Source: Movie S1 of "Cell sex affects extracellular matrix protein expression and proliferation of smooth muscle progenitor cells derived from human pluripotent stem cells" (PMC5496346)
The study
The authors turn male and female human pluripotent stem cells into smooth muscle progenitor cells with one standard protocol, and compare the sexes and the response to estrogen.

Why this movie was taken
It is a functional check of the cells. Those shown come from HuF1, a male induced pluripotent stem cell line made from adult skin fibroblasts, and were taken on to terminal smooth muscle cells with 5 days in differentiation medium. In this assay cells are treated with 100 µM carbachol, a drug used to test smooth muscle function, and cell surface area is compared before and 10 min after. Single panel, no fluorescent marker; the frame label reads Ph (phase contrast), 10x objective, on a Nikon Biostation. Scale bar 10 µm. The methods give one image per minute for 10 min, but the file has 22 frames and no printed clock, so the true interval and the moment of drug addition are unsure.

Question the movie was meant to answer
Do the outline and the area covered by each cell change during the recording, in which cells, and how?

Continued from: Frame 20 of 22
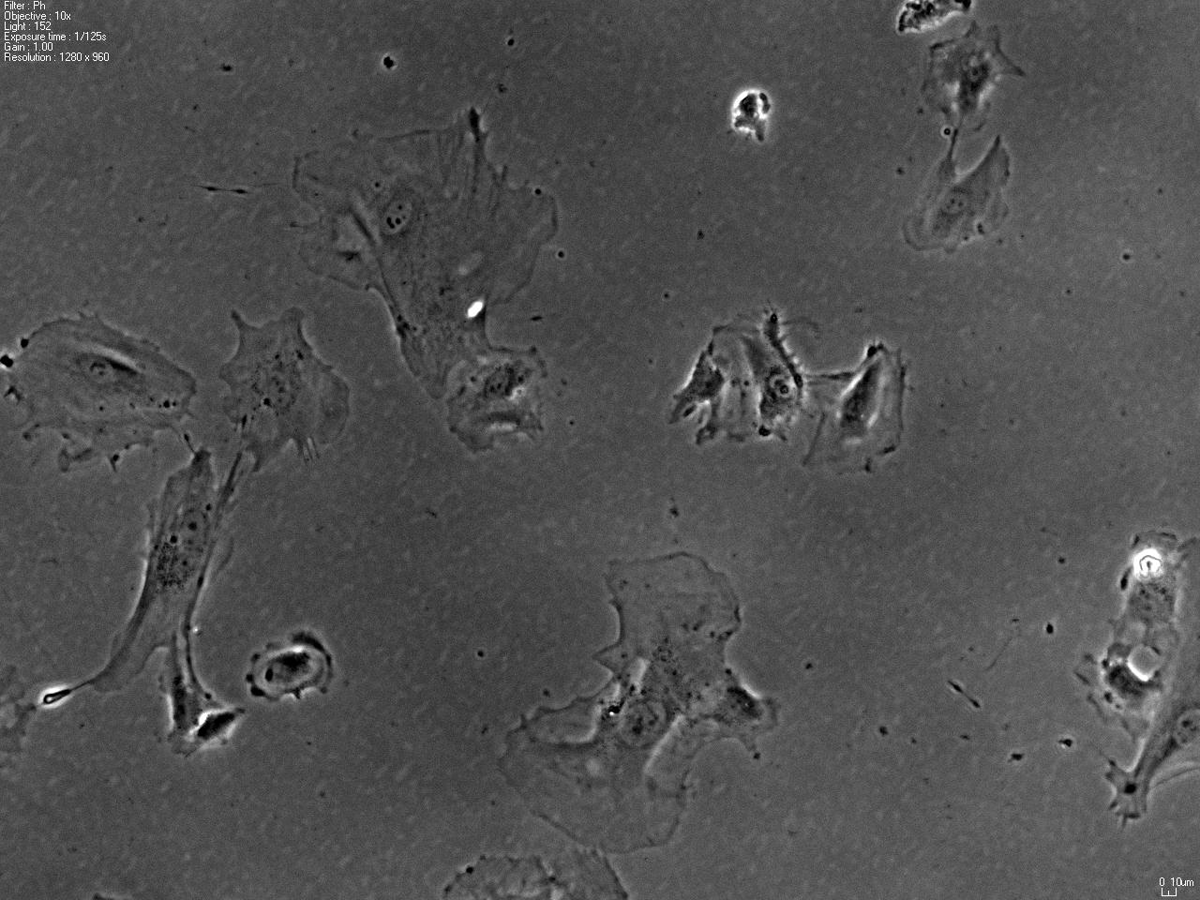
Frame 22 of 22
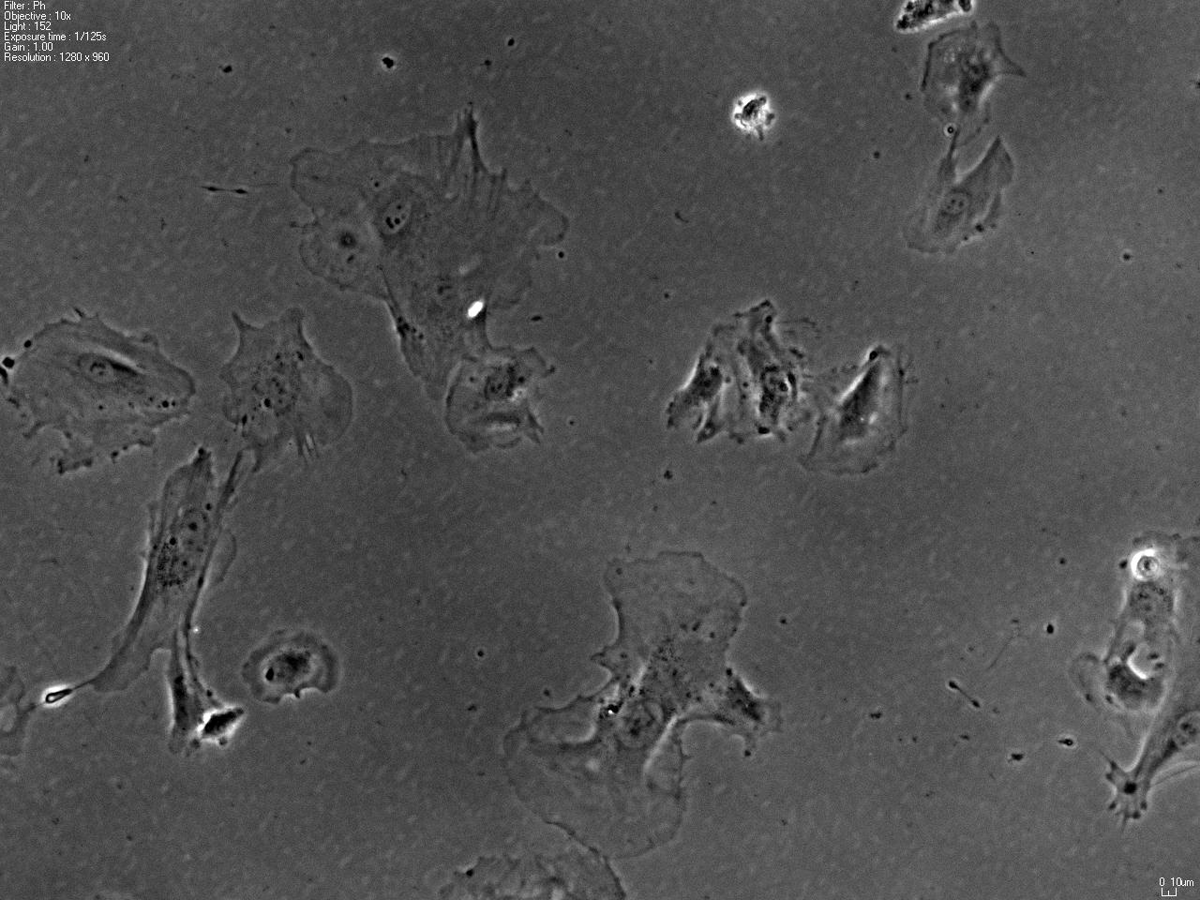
The middle and right cells of the three-cell island nearly lose their contact: the taut strands fade over the first step and leave only faint traces, so their tension has probably been released. The middle cell does not collapse further; its knobbed ridge loosens and a fine fringe appears on the freed side, suggesting early re-protrusion. The elongated cell likewise loses its strand to the broad cell above, yet hardly shortens. The lower group's second flank deepens into an arc, while its upper and lower lobes stay spread.

Spreading goes on elsewhere. The isolated cell widens its rim into a nearly complete lamella, the left cell of the right-edge group smooths its fan, and the large upper-left group advances its margin while angular folds near its nucleus shrink to a small dark ring. The small spiky cell stays rounded and the topmost upper-right cell stays bunched.

Over the whole movie, local, unsynchronised remodelling gives way after frame 13 to an abrupt, shared change and selective retraction, partly reversed later. That fits a contractile stimulus reaching cells with different adhesions, but without a vehicle control carbachol cannot be separated from the disturbance of adding it.

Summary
These iPSC-derived smooth muscle cells pull on substrate adhesions and neighbours, probably with actomyosin, while protrusion re-extends their margins; area falls only where pull beats adhesion. Carbachol is known to raise myosin activity through muscarinic calcium and RhoA/Rho-kinase signalling (PMC5625153), but neither pathway is visible here. Times are frame numbers. In frames 1–13 margins changed locally and each cell kept its own schedule: the isolated cell lost and rebuilt lamella, and the large lower group's flank hollowed from frame 11. Between frames 13 and 14 the whole field changed at once. Lighting and sharpness shifted, a loose particle was swept away, and change per step rose in every cell. Solution, perhaps the carbachol, was probably added there; the nine frames that follow would suit a 10 min record at one per minute. By frames 14–18 the isolated, topmost, small spiky and one right-edge cell had retracted and the lower group's waist narrowed. From frame 16 the island's middle cell retracted and pulled away from its right neighbour. The isolated cell largely respread by frame 22; the spiky and topmost cells did not. The elongated cell barely shortened.

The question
Yes, outlines and covered area change, selectively. From outlines traced by hand (approximate), comparing frames 13 and 22, the small spiky cell loses about 60% of its area and the three-cell island nearly 40%, mostly from its middle cell. The isolated cell is about a third smaller at frame 16 but only about 15% smaller at frame 22, and the right-edge cell recovers partly. The large lower group changes shape greatly but ends only about 10% below frame 1, most of that lost before frame 14. The elongated cell's spiky neighbour spreads. The movie supports a contractile response if frame 13–14 is the addition, but that is inferred. In another iPSC-derived smooth muscle assay, adding medium alone gave area fluctuations centred near zero (PMC6449838); no such control for this test is among the paper's movies, so shear, stress and motility remain possible.

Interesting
1. The lower group's flank becomes an arc between anchored lobes (frames 11–18), and a second arc forms on the other flank (frames 19–22), while the lobes keep total area nearly constant. Tension balanced by pinned ends would do this, but inward arcs can form without myosin IIA contractility on patterned substrates (PMC8391736). I am confident of the shape, less of the cause. Traction microscopy with a paxillin reporter, with and without ROCK inhibition, would test it.

2. Small cells tend to round up or retract around their perimeter, whereas most large, broadly spread cells lose margin piecemeal or hold. Adhesion may set whether force becomes area loss: another group saw large carbachol-induced area losses in iPSC-derived smooth muscle, but in cells partly detached beforehand (PMC4714916). An area assay could miss isometric contraction. Confidence is moderate, given few cells. Recording calcium, traction and area together, then staining for smooth muscle myosin heavy chain, would test it.

3. Beside the upper-left group's nucleus, angular folds enclose a bright patch (frames 19–21) that shrinks to a small dark ring at frame 22. This is too small and too brief to be called a second nucleus. It may be a dorsal ruffle closing: in other cells ring-shaped actin ruffles contract and close before fluid uptake (PMC5481797), and growth factor induces them in aortic smooth muscle (PMC4172730). Confidence is low; a longer recording with an actin reporter and a fluid-phase dye would test it.

